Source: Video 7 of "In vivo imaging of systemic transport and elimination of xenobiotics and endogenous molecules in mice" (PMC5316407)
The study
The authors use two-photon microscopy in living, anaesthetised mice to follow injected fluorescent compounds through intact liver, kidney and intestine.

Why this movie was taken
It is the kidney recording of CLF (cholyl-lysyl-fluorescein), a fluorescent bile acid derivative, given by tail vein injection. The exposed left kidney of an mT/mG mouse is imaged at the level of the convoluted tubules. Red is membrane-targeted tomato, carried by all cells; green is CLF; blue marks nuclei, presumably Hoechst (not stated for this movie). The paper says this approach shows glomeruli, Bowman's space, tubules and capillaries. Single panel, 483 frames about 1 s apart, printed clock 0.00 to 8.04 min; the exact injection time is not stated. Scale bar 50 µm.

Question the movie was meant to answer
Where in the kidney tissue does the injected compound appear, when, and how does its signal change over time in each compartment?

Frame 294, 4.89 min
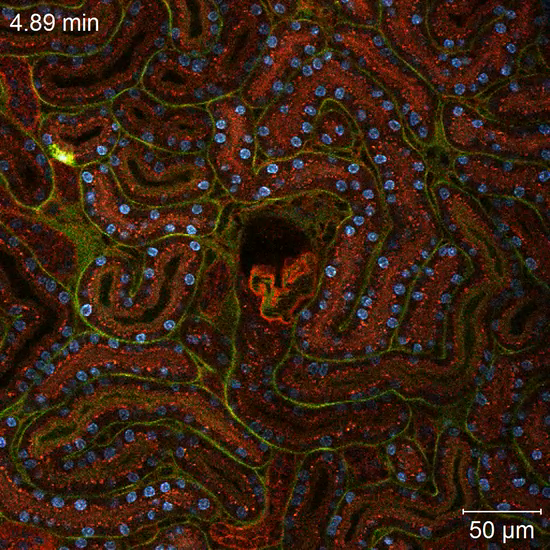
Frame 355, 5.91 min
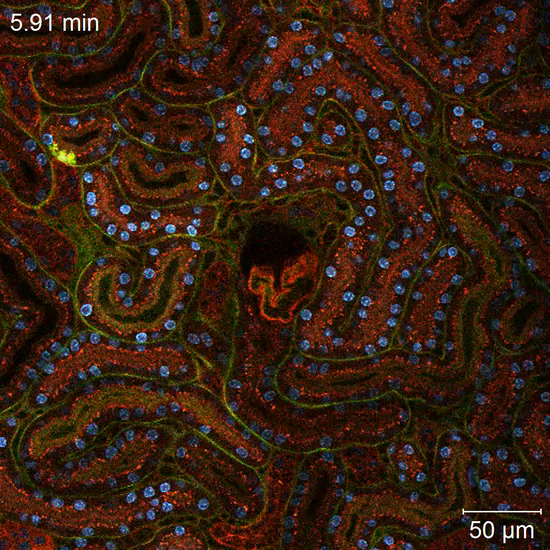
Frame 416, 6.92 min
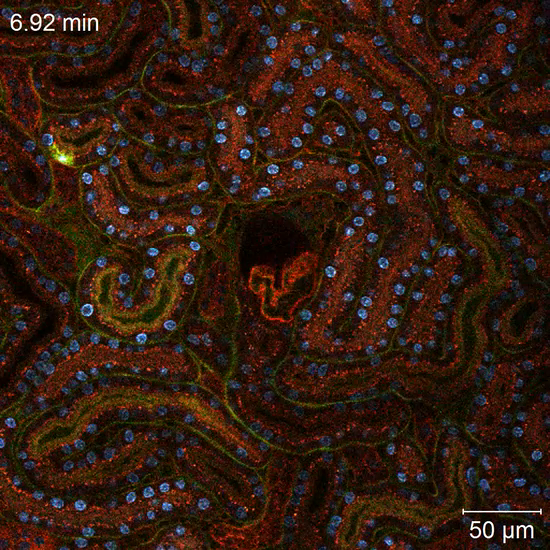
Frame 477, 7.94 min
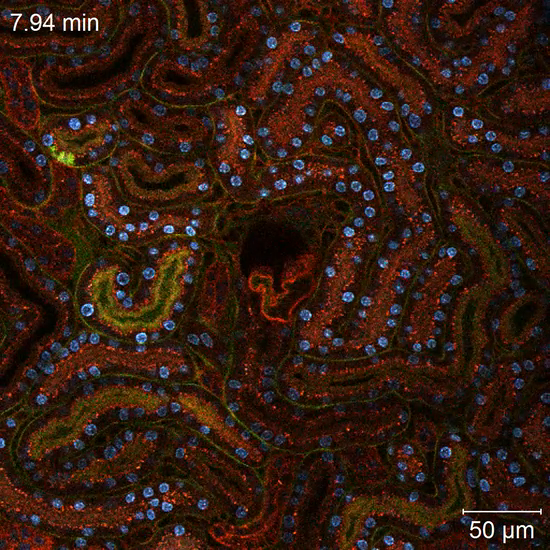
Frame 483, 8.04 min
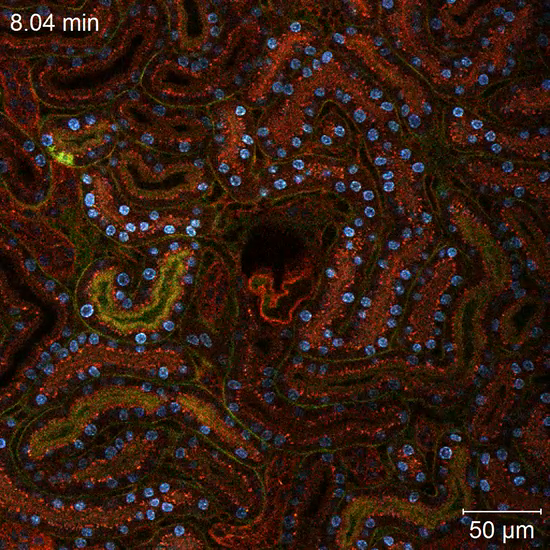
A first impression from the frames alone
Apical CLF keeps rising for minutes after plasma and interstitial CLF have largely fallen. Seen: the coil's bands appear at about 4.4 min, become continuous by 5.91 min and are strongest near the end, with a dimmer lumen haze. A second open tubule begins the same at about 6.9 min. Glomerular loops and interstitial pockets fall throughout. Inference: the supply is luminal and delayed, and the apical zone holds more signal than the fluid. The order curved segment (about 1.2 min), coil (4.4), upper-left tubule (6.9) would suit a slow retention wave, as on a chromatography column, if these belong to one nephron; that connection is not visible. Slow transporter uptake or delayed secretion upstream would also fit. Recording ends before a plateau.

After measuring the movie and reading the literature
Bile-acid dye creeps slowly along kidney tubules
After blood levels fall, a fluorescent bile acid keeps building up inside some kidney tubules, advancing along each one at roughly 1 to 3 micrometres per second, but it is unsettled whether the lining holds it back or the fluid itself is slow.

The test that matters most came out mixed. If the kidney lining holds back the bile-acid dye CLF, a tracer that is not held should cross tubules quickly. In one dextran movie it does: 4 of 6 lumens fill end to end within one 3 s sample. In the other, from the same kind of reporter mouse, 2 of 5 segments fill as slow ordered fronts of about 0.4 um/s. Slow fronts are thus not specific to CLF, and no second tracer was given in the same tubule.

The first reader's observation itself holds. In the coil, centre line and apical band rise from 3.2 and 0.7 units at 2.5 min to 48.6 and 47.3 at 7.8 min, while whole-frame green halves. The upper-left tubule also rises late, but had an earlier rise at 2.5 min. Bands are only modestly brighter than the lumen. Focus steps may scale the rise.

Much of this is in the source paper. The movie is Video 7 and the 'distal tubule' circle of Fig. 6b falls on the coil. Fig. 6d plots the rise and its near-plateau after the movie ends; the text reports luminal retention and accumulation.

What the paper does not describe is an advance along the tubule. Half-rise time is ordered along 6 of 7 rising segments over their full length; the seventh, lower-left, is ordered only over its first 70 um. Usable speeds run from 0.65 to 3.1 um/s. Two flat tubules show no rise. The nuclear channel does not follow the green in 5 of 7 segments. Opposite image directions rule out drift.

Retention remains the best explanation, at about 45%. In the same plane, 2 of 2 wide lumens carry a fluid pulse peaking at 0.47 min, and 6 of 7 rising segments lack it. A later paper saw another fluorescent bile acid collect on the luminal side of proximal and distal tubule cells, even with its uptake transporter blocked. Slow fluid in these particular nephrons is close behind at 35%.

Not shown: binding, saturation, a transporter, a link between tubules, or the coil's segment identity; my granule marker failed its control. All CLF fronts come from seven segments of one mouse. Video 9 gives no fair repeat, and its simultaneous three-channel drop at 3.3-3.5 min may set the distal peak times of Fig. 7a.

Decisive test: give CLF with a red dextran and compare both fronts in the same tubule, at two CLF doses. Retention predicts that CLF lags dextran; saturable retention predicts a smaller lag at the higher dose.

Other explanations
1. Slow or obstructed filtrate in these nephrons, CLF moving with the fluid; 35%. For: Video 8 slow dextran fronts in 2 of 5 segments; lumen and band rise together. Against: fast pulses in 2 of 2 wide lumens of the same plane; Video 10 lumens mostly fast. Neither is the same tubule.
2. The paper's reading: coil is a distal tubule receiving CLF concentrated after the loop of Henle; 12% as sole explanation. For: authors' label, late rise. Against: dextran reached distal tubules with Tmax 1.0-1.3 min in the paper, much earlier than 4-5 min. Segment identity cannot be told: my granule count gave 2.1-4.1 per 100 um2 for bright and 2.6-3.6 for dim Video 8 tubules, no separation.
3. Uptake from blood and secretion into the lumen; 4%. Against: interstitial CLF falls, the coil cell body does not load first, 2 of 2 flat tubules stay flat. Secretion upstream is not excluded.
4. Focus or display; 2%. Steps are real and can scale amplitudes.
5. Metabolite or brightening of the dye; 2%. Not testable.

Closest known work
Nearest: PMC11579514 (opened): a fluorescent taurocholate first collects on the extracellular luminal side of proximal and distal tubule cells, also with ASBT inhibited; says CLF is not an ASBT substrate. Same: luminal retention of a fluorescent bile acid. Left as new: ordered advance along individual tubules and its speed.
PMC5316407 (source, opened): same coil, rise, luminal accumulation and near-plateau; no axial front.
PMC9522658 (opened): delayed S2 and distal signal after S1 protein breakdown; degradation products, about 10 min delay, no front.
PMC8347119 (opened): arrival time of 2-NBDG orders early and late proximal segments; fluid arrival.
PMC12657750 (opened, passages): bile acid enrichment of proximal cells in cholestasis; no front in what was read.
PMC8210690 (not opened; abstract): dye intensity shift along proximal tubule gives nephron GFR.

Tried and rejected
Withdrawn: 'later tubules have slower fronts'. With windowed speeds rho is -0.89 (n = 6), but it leans on the unreliable upper-left speed; using full-length speeds and all seven segments it weakens to about -0.5 (worked by hand).
Withdrawn: both fluid pulses halve in 6 s; only 1 of 2 does.
Failed control: granule density as segment marker.
Dextran order test: came out partly against retention (2 of 5 in Video 8). In Video 8 bright_A is disordered (-0.41), dim_1 0.34, and dim_2 0.68 over only one or two samples; in Video 10 tubule 9 is disordered and tubule 7 is too short.
Drift and repeated frames: not the cause. Video 9 repeat: not usable. One nephron linking arc, coil and upper-left: not testable.
Nine searches found no such front; they cover titles and abstracts of open papers only.

